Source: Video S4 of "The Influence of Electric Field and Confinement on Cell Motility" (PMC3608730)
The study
The authors use a microfluidic chip with built-in Ag/AgCl electrodes to film NIH 3T3 mouse fibroblasts with or without a direct-current electric field, either on an open surface or inside narrow channels, and measure the cells' paths, speed, direction and shape.

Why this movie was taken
It is the confined, field-on condition; companion movies show confined cells without a field and unconfined cells with and without one. The cells are unlabelled and seen by phase contrast (10X objective) at 37°C and 5% CO2. The narrow horizontal strips are channels 20 µm wide and 80 µm high, coated with fibronectin and running parallel to the field. At the right is a wider area that also contains cells; the paper does not name it. Printed labels give the field as 5.5 V/cm, with the cathode (-) at left, the anode (+) at right and the arrow pointing towards the cathode. The methods state one image every 5 min for three hours, but no clock is printed and many movie frames are repeats, so the exact timing is unsure. Scale bar 100 µm.

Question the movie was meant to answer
How do fibroblasts confined in narrow channels move, and what shape do they take, while an electric field is applied along the channels?

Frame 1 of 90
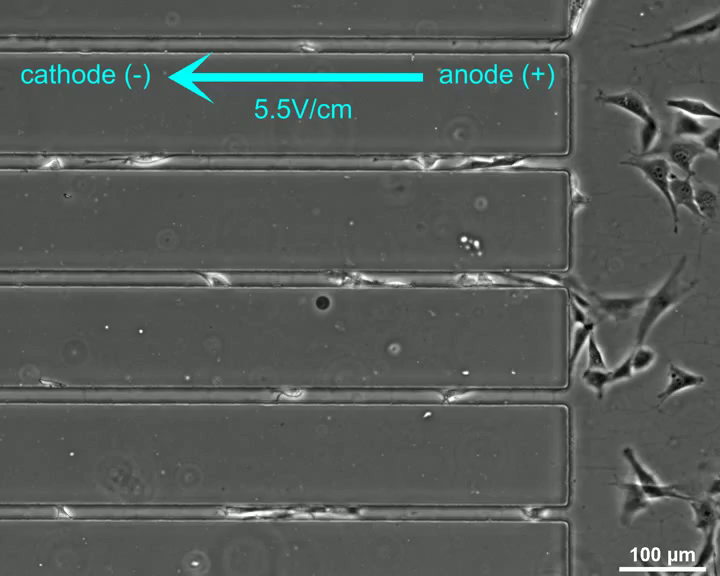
NIH 3T3 fibroblasts crawl by pushing out actin-rich protrusions, gripping fibronectin through integrins and pulling the rear forward with actomyosin. On an open surface several protrusions compete, so direction wanders. A 20 µm channel leaves essentially two choices, toward the cathode or the anode. The field adds a directional cue: 5.5 V/cm drops about 55 mV along a 100 µm cell. In other work, such fields redistribute charged membrane proteins and polarise PI3K and Rho-family signalling, and many fibroblasts turn cathodally. The experiment asks whether this cue sets the direction of cells whose axis the walls already fix.

At the start, geometry already shapes the cells. In the wider area, fibroblasts are spread, triangular or branched, with processes pointing many ways and no common alignment with the field; some touch in small clusters. Inside the channels, many are drawn out along the axis, singly or in end-to-end groups, while others are short and angled against a wall. Because the channels are 80 µm high, some probably cling to the side walls, partly out of focus. At one mouth, cells form a nearly continuous chain from channel to open area. One frame cannot show which way any cell is moving.

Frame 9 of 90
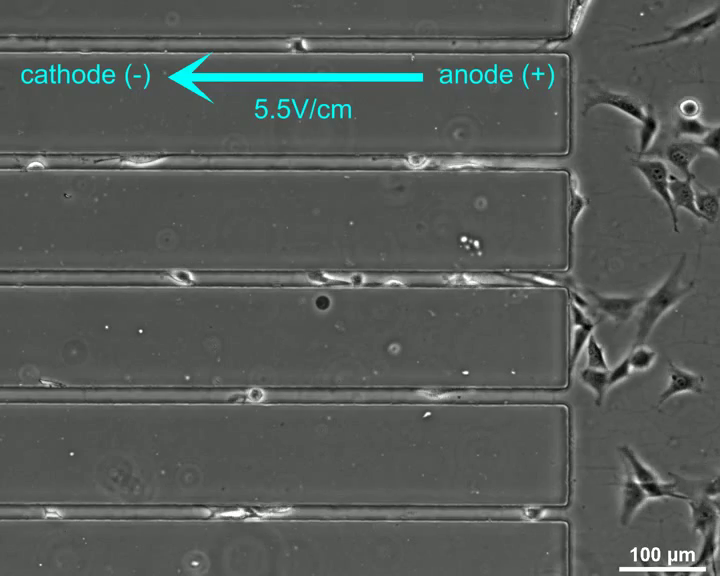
Several confined fibroblasts are advancing toward the cathode, the first directional evidence that the field may bias the choice the walls leave open. The isolated cell in the third channel from the top and the leading cell in the fourth each move roughly 40 µm that way, while others shift less and one near the bottom channel's mouth stays put. These unequal steps, with shape changes, fit active crawling better than passive drift.

In the bottom channel, the group's anodal rear draws in about 80 µm while its cathodal front advances much less, so the group shortens. Actomyosin contraction and adhesion release at the rear probably drive this, though cells sliding past one another could contribute.

In the wider area, most cells barely move. One there rounds up brightly, perhaps entering mitosis or losing adhesion; the fourth channel's leader also rounds, keeping material on its cathodal side. Without the no-field comparison, the field's role remains an inference.

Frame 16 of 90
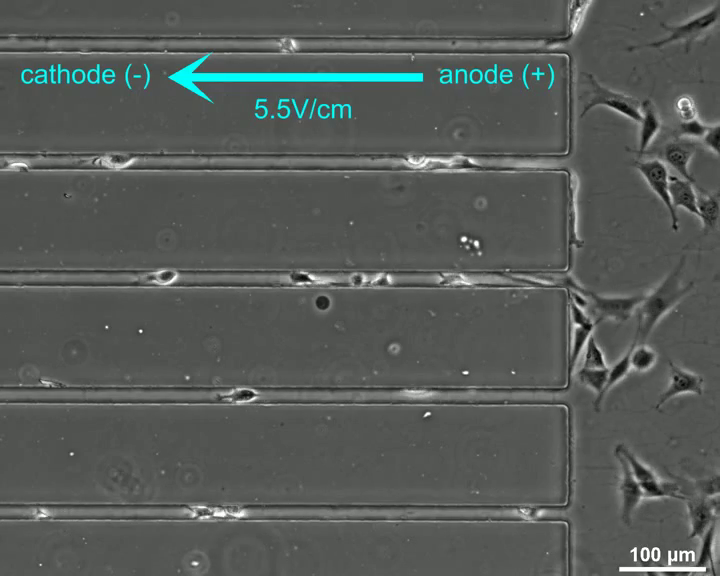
Confined fibroblasts keep moving toward the cathode in a crawling cycle: the front advances, then the rear lets go. The fourth channel's leader lengthens its cathodal process first, then its rounded body flattens into a spindle and follows about 15 µm, so its rounding was transient, without division. The third channel's isolated cell also rounds, then points toward the cathode, gaining about 20 µm. In the second channel, one cell's front holds while its anodal rear draws in about 40 µm. The bottom group's rear retracts abruptly into a rounded end while its front gains about 20 µm, probably as actomyosin tension breaks rear adhesions.

Not every cell responds equally: in the third channel's group, the middle cell stays put while its neighbours on both sides shift cathodally, perhaps because its adhesions hold more firmly.

In the wider area, the bright round cell becomes two lobes, which favours cytokinesis over detachment, although blebbing remains possible. Most spread neighbours barely move.

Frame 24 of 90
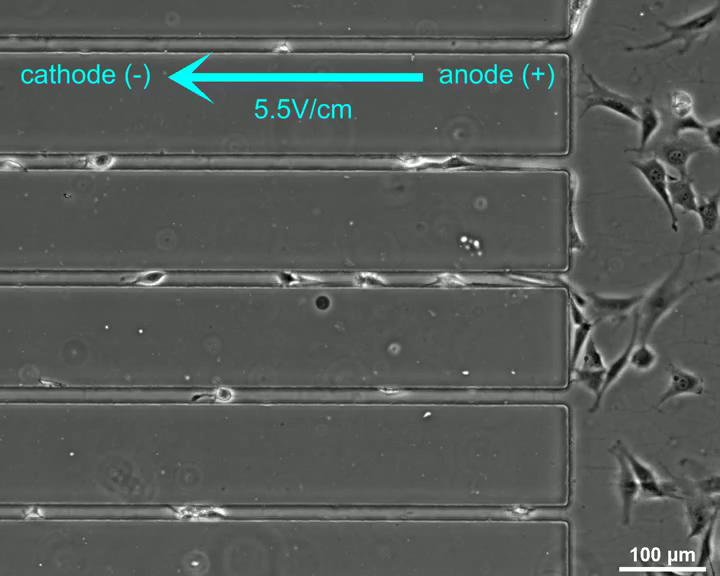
The confined fibroblasts keep their cathodal direction through repeated crawling cycles, which suggests lasting polarity. The fourth channel's leader gradually extends its cathodal process while staying spindle-shaped, then abruptly pulls in its anodal tail and rounds up. Its front gains about 30 µm and its body about 20 µm. This second rounding fits myosin tension building until rear adhesions give way, with the front still gripping. The cell behind it also moves about 30 µm toward the cathode.

The third channel's isolated cell advances about 15 µm behind a lengthening cathodal process. In that channel's group, the slow middle cell is approached by its anodal neighbour until their outlines merge, probably by contact or overlap. The bottom group now moves about 20 µm at both ends, and the cell near that channel's mouth, earlier stationary, shifts slightly cathodally.

In the wider area, the two-lobed cell keeps its paired, nearly equal bodies for most of the interval, then both lose their bright rims and flatten in place. A stable pair that respreads fits two daughters after cytokinesis better than blebbing, although their borders are not clear. Its spread neighbours barely move.

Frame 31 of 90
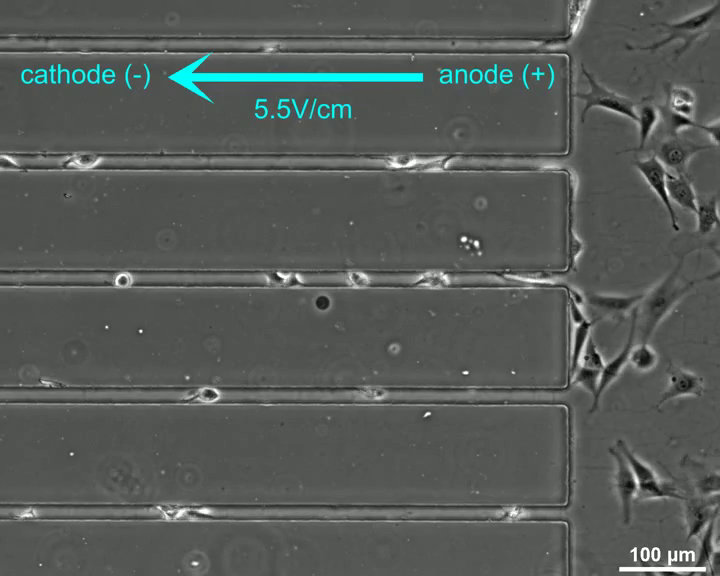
The confined fibroblasts continue toward the cathode, and the isolated cell in the third channel now goes through the contraction phase seen earlier in the fourth channel's leader. It abruptly loses its spindle shape and rounds up, then its body travels about 30 µm in total while its front gains much less and its cathodal process shortens out of view. Actomyosin probably pulls the body up to an anchored front. Keeping direction through rounding suggests that polarity outlasts the shape change, though weakly attached cells might also be nudged by flow.

The fourth channel's leader also closes up on its front: its body gains nearly 20 µm, its process tip somewhat less, and it starts to lengthen again. In the second channel, the pair's anodal tail draws in about 25 µm while its front gains roughly 15 µm.

The third channel's once-stationary middle cell now starts to shift, by about 10 µm, while its group's leading cell and the top-channel cell keep their steady cathodal course with 10–20 µm each. In the wider area, spread cells mostly hold position, and the presumed daughters stay flattened side by side, too close together for their borders to be told apart.

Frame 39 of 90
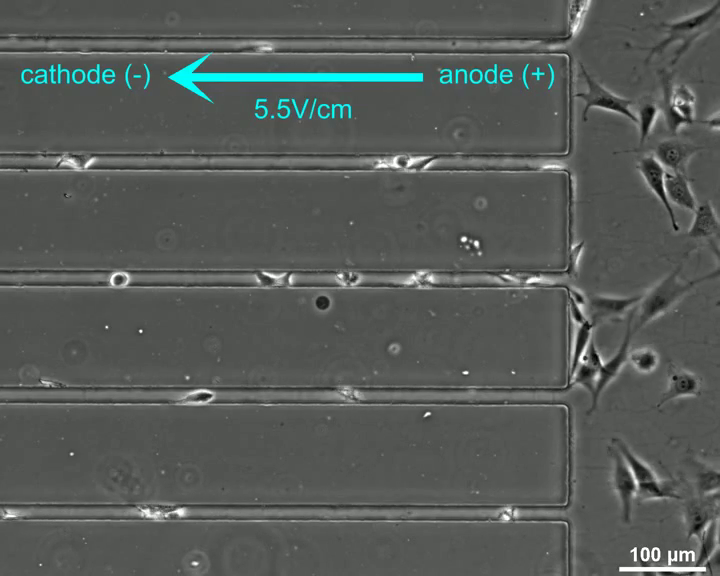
Confined fibroblasts keep advancing toward the cathode, and flow now looks a poor explanation for it. The third channel's isolated cell stays round and nearly stalls, gaining about 5 µm, while the fourth channel's irregularly shaped second cell travels steadily about 30 µm. Flow should have carried a loosely attached round cell at least as far; more likely that cell lacks enough grip on fibronectin to pull itself along, so traction is driving the others.

A fibroblast probably enters the second channel from the wider area. It lies bent round the corner of the mouth, then its outer part abruptly withdraws from the end wall while a compact body brightens just inside. Cells outside can therefore join the channels, taking the corner as a continuous adhesive surface.

The fourth channel's leader confirms its re-extension, changing from a rounded body to a tapered spindle and gaining about 10 µm. In the second channel's pair, the front reaches about 15 µm and the anodal tail draws in while the round body between barely moves, so protrusion and retraction precede the body. The third channel's group shifts 10–15 µm, and the bottom group 20–30 µm.

In the wider area, spread cells still mostly hold position. The presumed daughters stay close together without clear borders.

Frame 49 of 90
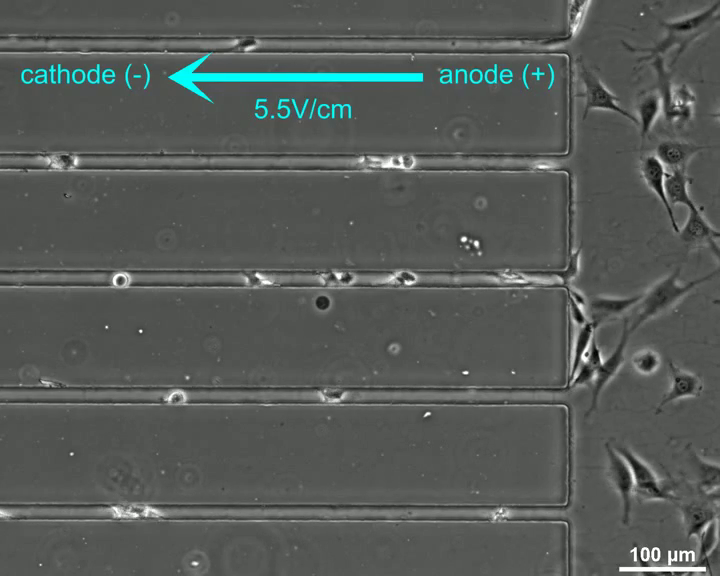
The confined fibroblasts keep crawling toward the cathode. The fourth channel's leader starts another contraction phase: its tapered spindle shortens, then rounds up late in the interval. Its body travels about 25 µm while its front gains only about 15 µm, again as if actomyosin pulls the cell up to a gripping front. The cell behind it advances about 20 µm and becomes more compact.

The third channel's isolated cell stays round and makes no net progress, while its group neighbours move 10–20 µm and the bottom group about 30 µm. This further weakens flow or passive electrical drift as the main driver. Poor traction remains possible, but such lasting rounding could also be mitotic; no division is visible.

On the end wall between the second and third channels, a fibroblast creeps down to the third channel's mouth and turns its body into the corner, with its tail still along the wall outside. This looks like the start of another entry.

The top-channel cell and the second channel's cathodal cell each gain 15–20 µm, and the second channel's pair shortens as its tail outpaces its front. In the wider area, other spread cells remodel their processes but mostly shift 10 µm or less.

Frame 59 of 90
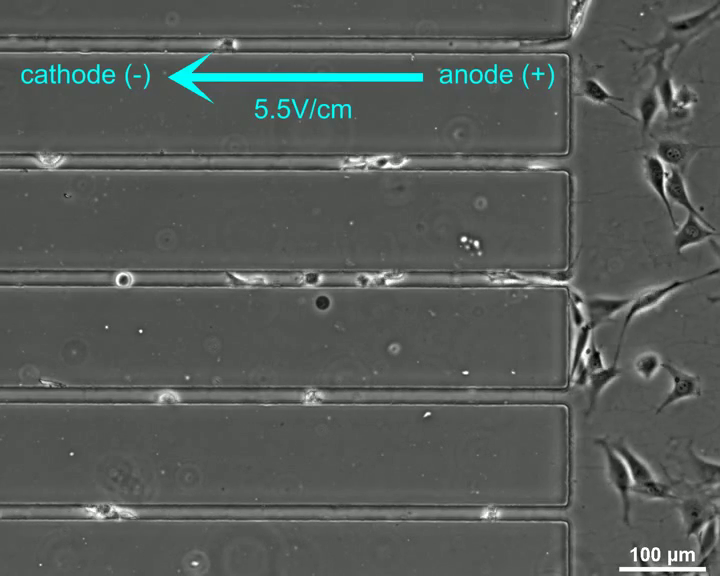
Fibroblasts that grip the channel walls keep advancing toward the cathode, while the one that stays round does not. The third channel's isolated cell creeps about 4 µm toward the anode, as the bottom group gains roughly 30 µm the other way, so a shared cathodal flow cannot easily explain the movement. At 5 min per new image it has been round for over an hour, against about 20 min from rounding to two lobes in the first bright cell of the wider area. Poor adhesion fits that better than normal mitosis, though mitotic arrest remains possible.

At the third channel's mouth, the end-wall fibroblast slides its body round the corner and inside, leaving a thin tail outside: the open area is supplying new cells to the channel.

The fourth channel's leader gains about 10 µm and flattens into a dome against one wall, probably respreading. Its follower gains about 20 µm as a rounded, lumpy cell. The second channel's pair lengthens, its front outpacing its rear.

In the third channel, the merged outline separates into two bodies, supporting contact or overlap. The anodal body snaps back about 20 µm against its neighbour, perhaps recoiling as the contact breaks.

In the wider area, one fibroblast narrows into a long spindle: active remodelling without shared cathodal progress.

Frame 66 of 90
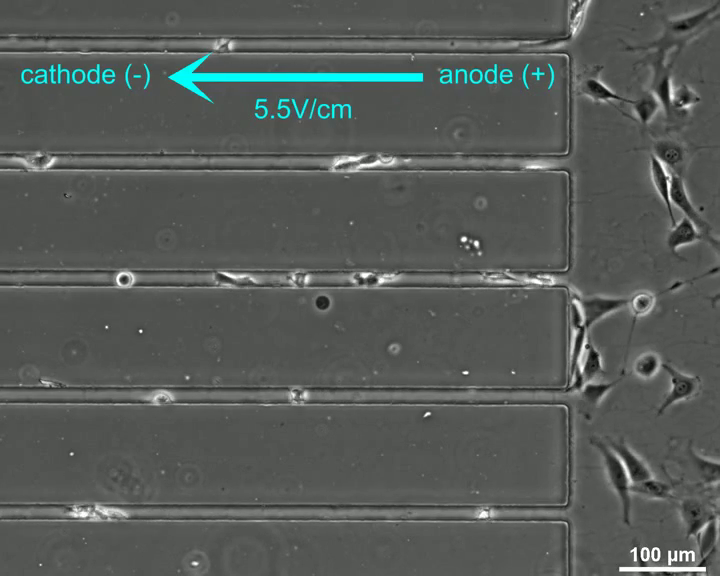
In the wider area, a spindle-shaped fibroblast rapidly rounds up, probably by strong cortical actomyosin contraction as its adhesions disassemble. The bright body forms partway along the old spindle and stays tethered by thin strands along its former arms. These look like retraction fibres, which fits mitotic entry, although rounding without division is possible; no daughters are visible yet.

Confined fibroblasts continue cathodally. The fourth channel's compact follower gains nearly 20 µm while its dome-shaped leader gains about 7 µm, so they close up. The bottom group's front gains about 20 µm and its rear about half that, so the group lengthens. The second channel's cathodal cell extends and shifts about 15 µm.

In the third channel, the leading and middle group cells each advance about 15 µm while the anodal body barely moves, confirming that the once-merged outline held separate cells. At that channel's mouth, the entering fibroblast pulls its tail off the outer wall and then draws its rear about 20 µm into the channel, completing its entry by the same front-hold, rear-release cycle as its neighbours. The isolated round cell remains stalled.

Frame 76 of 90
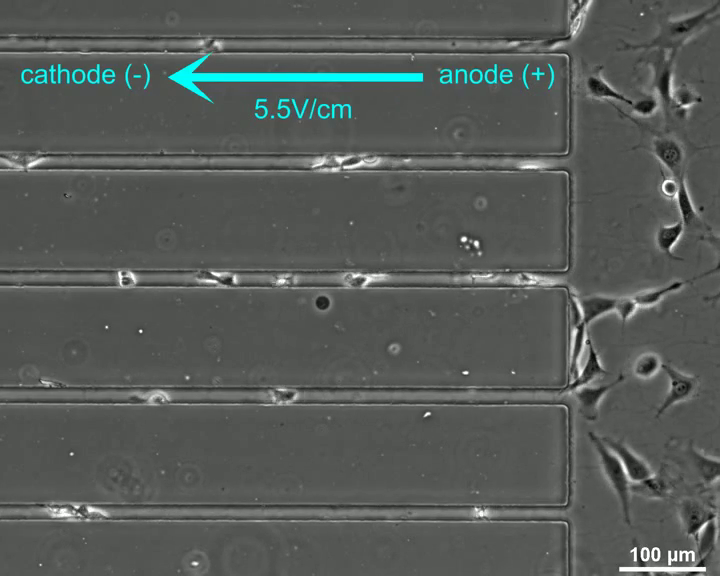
In the wider area, the fibroblast that rounded up probably completes mitosis: its bright body becomes irregular, then gives way to two elongated bodies lying along the old spindle axis. The daughters appear to respread along the tethered arms, which in other cells guide post-mitotic spreading. A second spindle-shaped neighbour, further up the cluster, abruptly rounds into a small bright body, perhaps for the same reason.

The third channel's isolated cell stays round for most of the interval, then becomes blocky and finally shows two compartments stacked across the channel. This could be cytokinesis or respreading onto the walls, so my earlier preference for poor adhesion over mitosis now looks too strong.

Other confined cells keep migrating cathodally. The third channel's leading and middle group cells, the second channel's cells and the fourth channel's follower gain about 20 µm, the follower respreading as it goes. The bottom group's front gains nearly 30 µm. The fourth channel's leader moves under 10 µm, but late on extends a thin cathodal process, probably starting another crawling cycle.

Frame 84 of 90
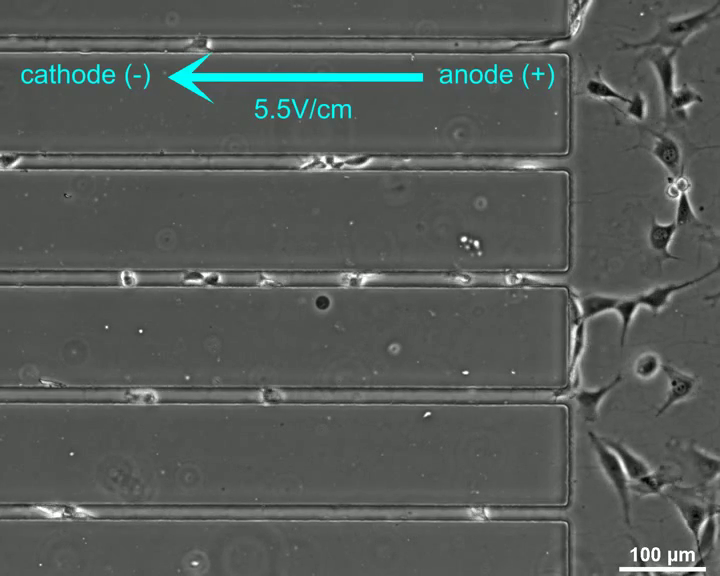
The second rounded fibroblast in the wider area probably enters cytokinesis: it stays a single bright sphere, then late on becomes two similar bright bodies pressed together. The pair is too recent to exclude blebbing. The earlier presumed daughters flatten and broaden, and one extends a process about 25 µm across the open surface, supporting completed mitosis followed by fresh integrin-based spreading.

In the third channel, the isolated cell's two compartments draw back into one rounded outline, so they were probably not lasting daughters; poor grip regains weight.

The other confined cells keep crawling cathodally. The fourth channel's leader brings its body up about 15 µm behind the process it had just extended, completing another cycle, and its follower keeps pace. The third channel's leading and middle group cells gain about 15 µm, while the two cells nearer the mouth round up as they advance. Beside the fourth channel's mouth, a spread cell that already points a thin process round the corner abruptly releases the open surface and collapses against the end wall, after which cell material thickens in the entrance. The sequence suggests that this cell is entering, front first.

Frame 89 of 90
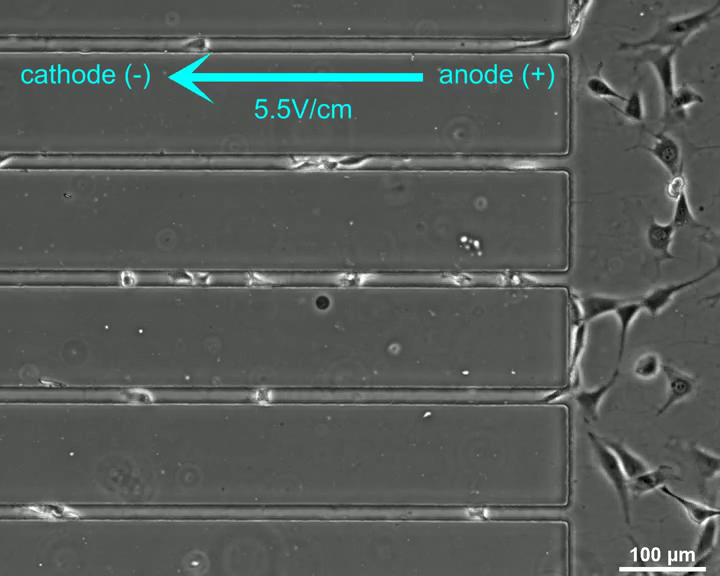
A fibroblast is probably entering the fourth channel: the process in its mouth thickens and lengthens about 12 µm toward the cathode, most likely by actin-driven extension along the wall. The cell that had just released the open surface now lies against the end wall down to the mouth and is the likeliest owner, although other cells line the same wall. A different spread cell stays just outside.

The confined cells also keep crawling cathodally. The third channel's leading group cell gains about 15 µm and the middle one about 10 µm, while its isolated round cell stays put. The fourth channel's follower gains about 10 µm and closes on its leader, and the second channel's pair lengthens as its front outpaces its tail.

In the wider area, one fibroblast steadily extends a process across the field axis until it appears to meet a neighbour. Another abruptly pulls in its broad lamella, leaving a thin strand. The paired bright bodies press closer but keep a two-lobed outline, which suits cytokinesis, although no separated daughters are visible yet.

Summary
NIH 3T3 fibroblasts crawl by extending a front, gripping fibronectin and contracting the rear. In the channels the walls fix the axis, and the field probably biases which end leads. The movie holds 37 distinct images; at 5 min each they span the stated three hours. In that time the fourth channel's leader moves about 175 µm toward the cathode (about 60 µm/h) and its follower about 225 µm (75 µm/h). The bottom group's front gains about 230 µm and the top-channel cell about 130 µm. Progress comes in cycles: the fourth channel's leader rounds by frame 24, becomes a spindle around frame 39, rounds again by 49, flattens by 59 and extends once more by 76. Keeping direction through rounding suggests lasting polarity. Cells from the wider area also join: one probably enters the second channel by frame 39, one enters the third between frames 49 and 66, and another starts into the fourth at the end. The third channel's isolated cell gains about 110 µm by frame 49, then stays mostly round and stalls. In the wider area, cells remodel without shared cathodal progress; three round up and become two-lobed 15–25 min later, probably dividing.

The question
The movie answers most of this. Most adherent confined fibroblasts advance along the channel toward the cathode, at unequal rates and with pauses; frames 1, 24, 49, 66 and 89 show this best. Exceptions are the third channel's recoiled cell and its neighbour, which shift only about 10 µm after frame 59. Shape alternates between axial spindles with cathodal processes (frame 24, third channel), compact or rounded bodies (frame 49, fourth channel) and irregular, wall-attached forms (frame 89). The stalled round cell argues against shared flow. This movie alone cannot show that the field causes the bias, but the companion without a field (Video S3) supports it: there, confined cells travel roughly 50–100 µm in three hours, some each way, and often away from a neighbour. Cells here could still be moving partly away from the crowded mouths, which S3 does not show; reversing the field would test this.

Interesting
1. Spread cells in the wider area show little shared cathodal movement. Lack of confinement is not enough to explain it: in the companion with unconfined cells at 5.5 V/cm (Video S2), spread cells turn across the field and move about 65–205 µm cathodally. Current conservation may weaken the field here: 20 µm channels repeat every 135 µm, so the wider area would have about a seventh of the channel field, near 0.8 V/cm, if the heights match and 5.5 V/cm refers to the channels. In other work, 3T3 directionality stayed weaker at 1 than at 3 V/cm (PMC11980103). I am confident of the behaviour; the cause is a guess. Model the local field, then match it in open and confined regions.

2. The third channel's isolated cell stops when it stays round, then drifts nearly 10 µm toward the anode between frames 49 and 89. It is mostly round for about two hours, far longer than the 15–25 min between rounding and two lobes in the wider area. It may have lost traction, as round cells also lag in Video S2, or be arrested in mitosis; the drift could be electrophoretic or mechanical. The stall is clear, its cause uncertain. Label chromatin and paxillin, track tracer beads, and switch off the field.

3. The fibroblast that rounds in the wider area (frame 66) stays tethered by thin strands, and its presumed daughters respread along them by frame 76. In other cells, daughters respread along retraction fibres into the mother's footprint (PMC7614879), so the same may happen here. I am fairly confident of the division. Image histone and membrane markers, and cut the strands with a laser.

